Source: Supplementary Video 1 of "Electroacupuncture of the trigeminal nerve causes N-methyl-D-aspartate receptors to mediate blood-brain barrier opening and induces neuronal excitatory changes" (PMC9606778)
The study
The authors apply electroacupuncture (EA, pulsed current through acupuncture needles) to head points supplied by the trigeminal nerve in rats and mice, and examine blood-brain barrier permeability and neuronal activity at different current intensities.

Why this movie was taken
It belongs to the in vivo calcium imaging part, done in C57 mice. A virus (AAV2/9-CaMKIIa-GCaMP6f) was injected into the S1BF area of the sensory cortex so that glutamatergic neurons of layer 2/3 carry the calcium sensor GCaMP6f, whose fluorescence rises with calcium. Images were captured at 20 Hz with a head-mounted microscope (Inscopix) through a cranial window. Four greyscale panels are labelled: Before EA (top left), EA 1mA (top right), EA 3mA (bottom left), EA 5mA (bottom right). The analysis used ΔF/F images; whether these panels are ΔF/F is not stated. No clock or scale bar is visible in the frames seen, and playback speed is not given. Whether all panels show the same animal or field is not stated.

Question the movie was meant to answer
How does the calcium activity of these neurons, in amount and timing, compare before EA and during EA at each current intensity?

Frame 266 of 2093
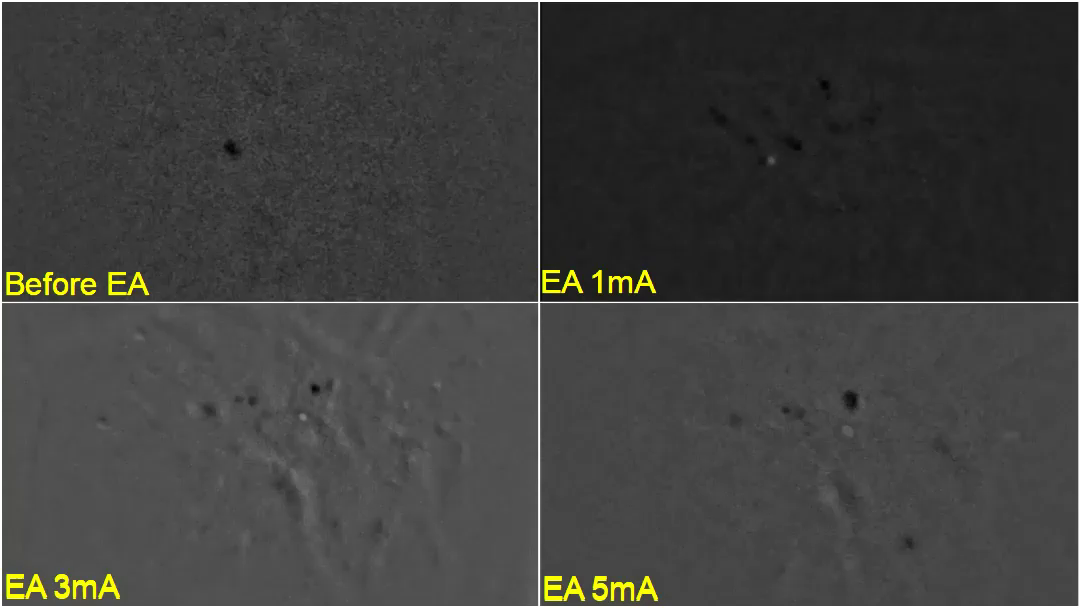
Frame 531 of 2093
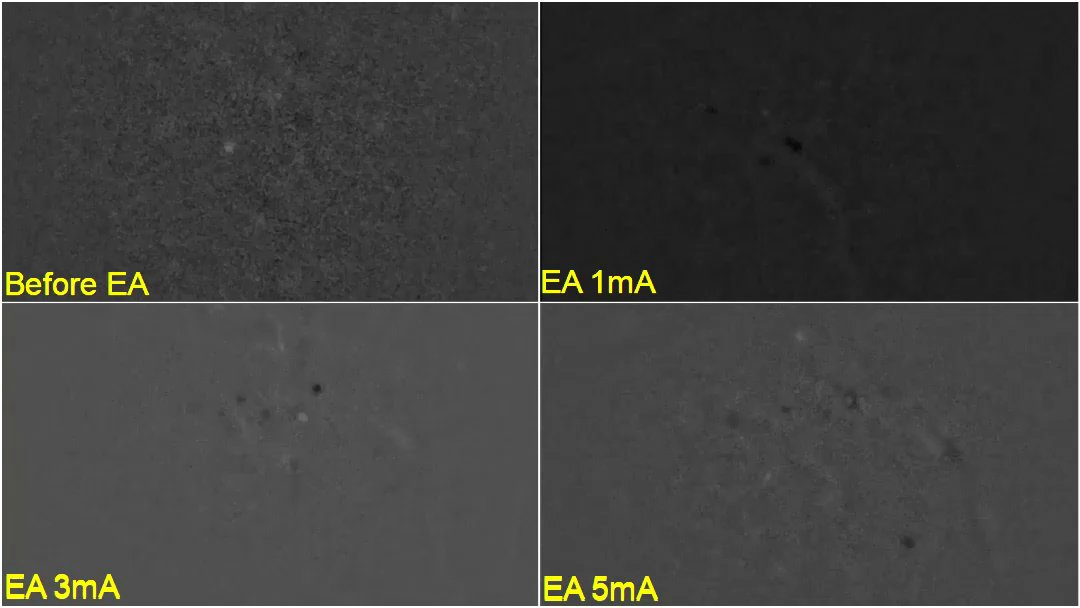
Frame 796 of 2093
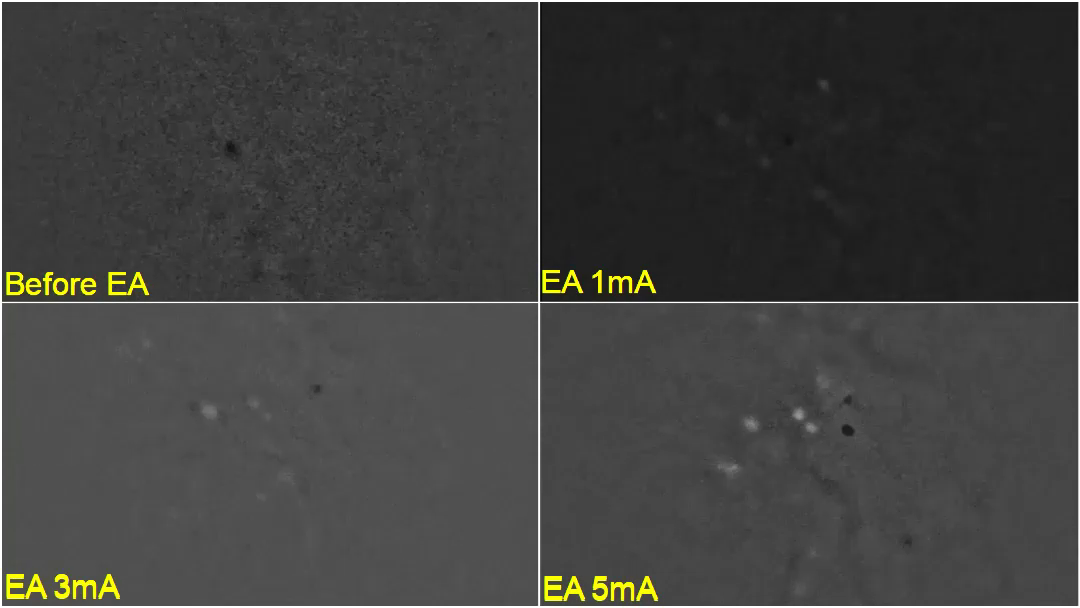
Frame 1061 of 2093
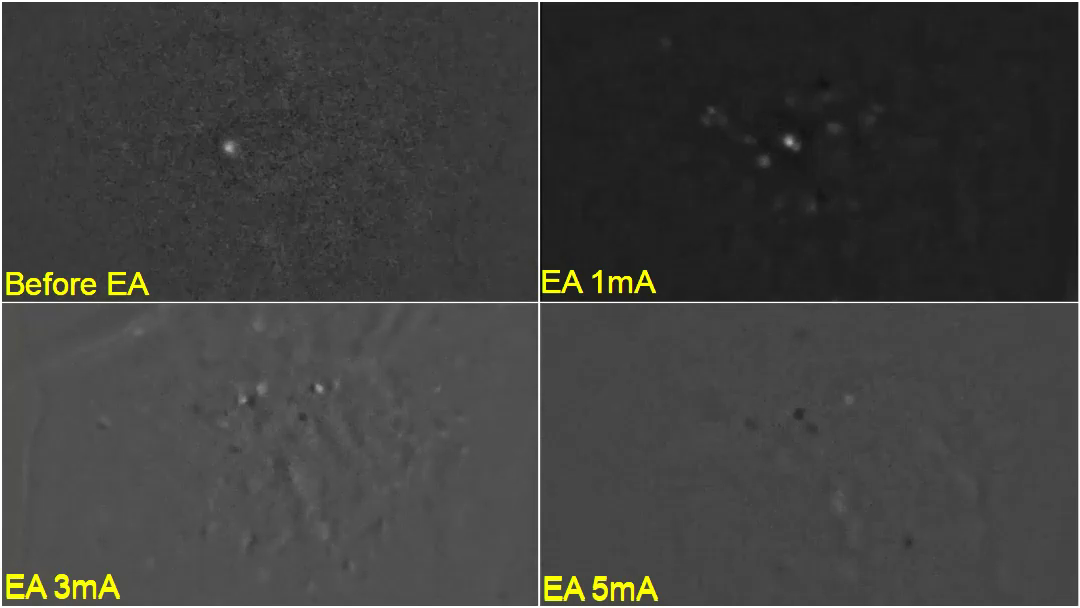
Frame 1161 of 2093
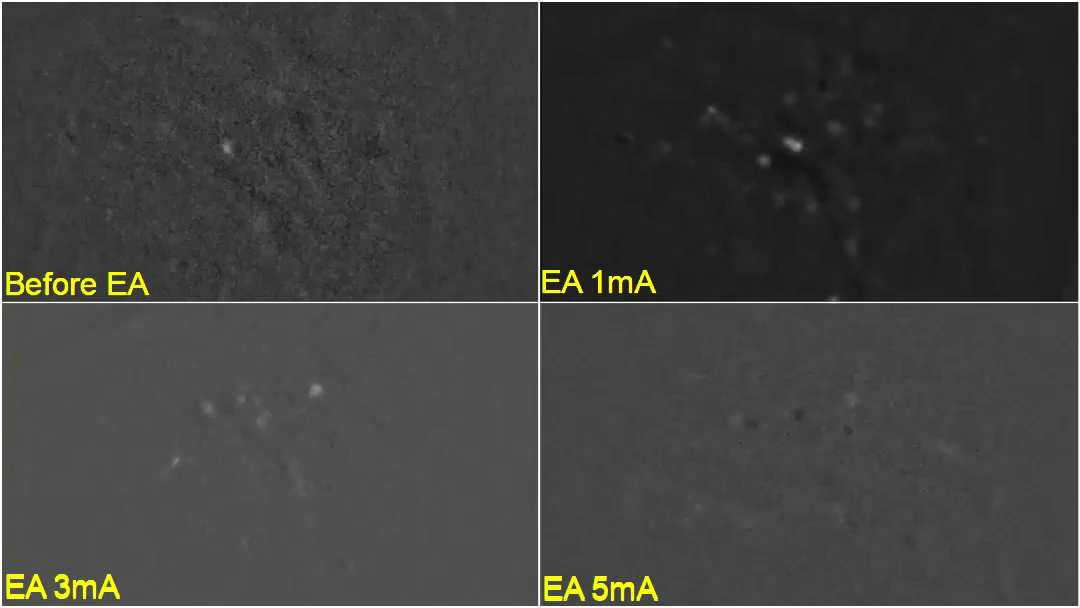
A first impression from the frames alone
Two neighbouring neurons exchange states, in opposite directions, in both recordings. At 3 mA the upper cell is dark and the lower one bright from about 299 to 717. By 1135-1696 the upper is bright and the lower dark. At 5 mA the upper is dark and the lower bright at 120-266. Later the upper is bright or ring-shaped and the lower dark at beats (796, 1195, 1374, 1553). The notes judge the two panels to be the same field. The lower cell fits one shift of the cluster well, the upper only roughly, so its identity is less sure. Bleaching or one common drift would not push adjacent cells opposite ways. Inference: slow redistribution of activity between neighbours, for example competition through shared interneurons, restarting with each stimulation; or a slow lateral or axial drift bringing one cell into focus and the other out.

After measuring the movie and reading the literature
Apparent neuron swap looks like an imaging artefact
Two neighbouring spots in mouse cortex seem to swap brightness during electroacupuncture, but the fading one behaves like an over-exposed patch that moves opposite to its surroundings, and slow drift of the whole field may add to it, so no exchange of activity is shown.

The claim is that two adjacent S1 neurons trade activity during electroacupuncture. Three deciding tests cannot be run: there are no raw frames to show a sensor ceiling, no trial boundaries to test a reset, and I did not locate the pair before current.

Seen: in 2 of 2 panels the upper spot rises while the lower falls (3 mA -51 to +47 and +22 to -15; 5 mA -49 to +17 and +38 to -3). Two details fail. At 4 of 4 named 5 mA beats the upper core is dark together with the lower spot. And registration matches only the lower spot between panels; the position of the 3 mA upper cell holds a weak falling signal at 5 mA.

The lower spot does not behave like a normal calcium-reporting cell. Its fast signal is opposite to its neighbours in 10 of 10 epochs (-0.31 to -0.72), is predictable from the rest of the panel at r about 0.95, and it is the flattest of 30 and of 16 hot spots. Pixels pinned at a ceiling would do this, since what is displayed is then a constant minus the local background. The best evidence is one cell, the 5 mA upper soma: while dim its core is unrelated to the lower spot (-0.19 to 0.07); as it brightens the core locks on (0.80, 0.96, 0.98, 0.99; slope near 1) and the locked patch spreads from 0 to about 85 px inside a bright rim.

Several measurements weaken this. Negative skew is common (8 of 30, 3 of 16 spots). The lower spot is less flat when bright, and a 1 mA spot is about as flat. In my toy model flatness does not separate clipped from unclipped cores, and unclipped versions also reach late correlation 1.00, though with upward beats; only clipped versions gave inverse beats. The toy's geometry was chosen by me. The 3 mA upper cell never locks, so clipping does not explain its rise.

The slow trends may have another driver. The first background component away from cells follows both spots in 2 of 2 panels (-0.93/+0.85; -0.86/+0.92). Drift, focus or neuropil could do this; correlated monotonic trends cannot separate them.

The paper reports rhythmic waves and event counts only (Fig. 7). The nearest opened paper, TUnCaT, treats false transients from surroundings, not inversion. Verdict: clipping plus background subtraction for this spot and this core, about 80%; slow trend cause open; neighbour exchange about 4%. Trace amplitudes or 'inhibition' read from these two spots should not be trusted; I make no claim about other cells.

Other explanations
1) Exchange of activity between neighbours (shared interneurons): about 4%. For: opposite slow trends in 2 of 2 panels. Against: the lower has no upward beats of its own, the late 5 mA core co-moves with it, and the upper is not matched across panels. 'Resets between trials' and 'absent without current' were not tested: the pair was not located in the Before panel and no trial boundaries are visible.
2) Bright constant unclipped object made inverse by background subtraction: about 12% for the lower spot. It could give inverse beats, though in my toy it gave +1.00 with neighbours, a result that depends on the assumed neuropil. It does not explain the spreading locked core.
3) Slow lateral or axial drift, or field-wide neuropil change: about 55% as a contributor to the SLOW trends. For: a check background component in 2 of 2 panels; vessel-edge contrast in early 3 mA frames. Against: spot trends are mixed (3 mA 9 up, 3 down of 34; 5 mA 4 up, 5 down of 19). The component cannot separate focus from neuropil. It does not explain fast locking.
4) One displaced soma: about 2%; both spots coexist. At 5 mA frame 1 three dark-left/bright-right pairs with similar offsets are visible, which I did not resolve into cells or displacement.
5) Unlabelled nucleus as the ring: about 2%; the core follows another spot at r 0.98.

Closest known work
Nearest opened: PMC8815790 (TUnCaT, passages): surroundings put false transients into a cell's trace. Same: a cell trace driven by its background. Differs: false transients from contamination, not inverse signal in clipped pixels. 
PMC9205633 (Minian, passages): background removal with a wrong window gives artefacts; no passage on saturation was returned.
PMC10362196 (Inscopix protocol, passages): no passage on saturation was returned.
PMC5223459 (EA and voltage-sensitive dye in rat S1, passages): S1 signals reduced after EA in nerve-injured rats; population signal, no cell pairs.
Left as new: no biology. That clipped pixels invert after background subtraction is general image-processing knowledge; I found no paper stating it for this case.

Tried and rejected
Padding: Before, 1 mA and 3 mA panels stop near frames 1900, 1670 and 1840; late 3 mA frames excluded from the key tests (a check's last 3 mA epoch includes them and is not used). Before-panel looping: best lag 632 frames, r only 0.26, unresolved. Half-max area as a clipping meter: lower 64 to about 90 px at 5 mA but 57 to 66 at 3 mA, not decisive. Skew and core flatness as sole markers: rejected as unspecific. My first statement that the toy shows none of these features without clipping was too strong and is withdrawn. A check stopped on memory; redone as 15 and 30.

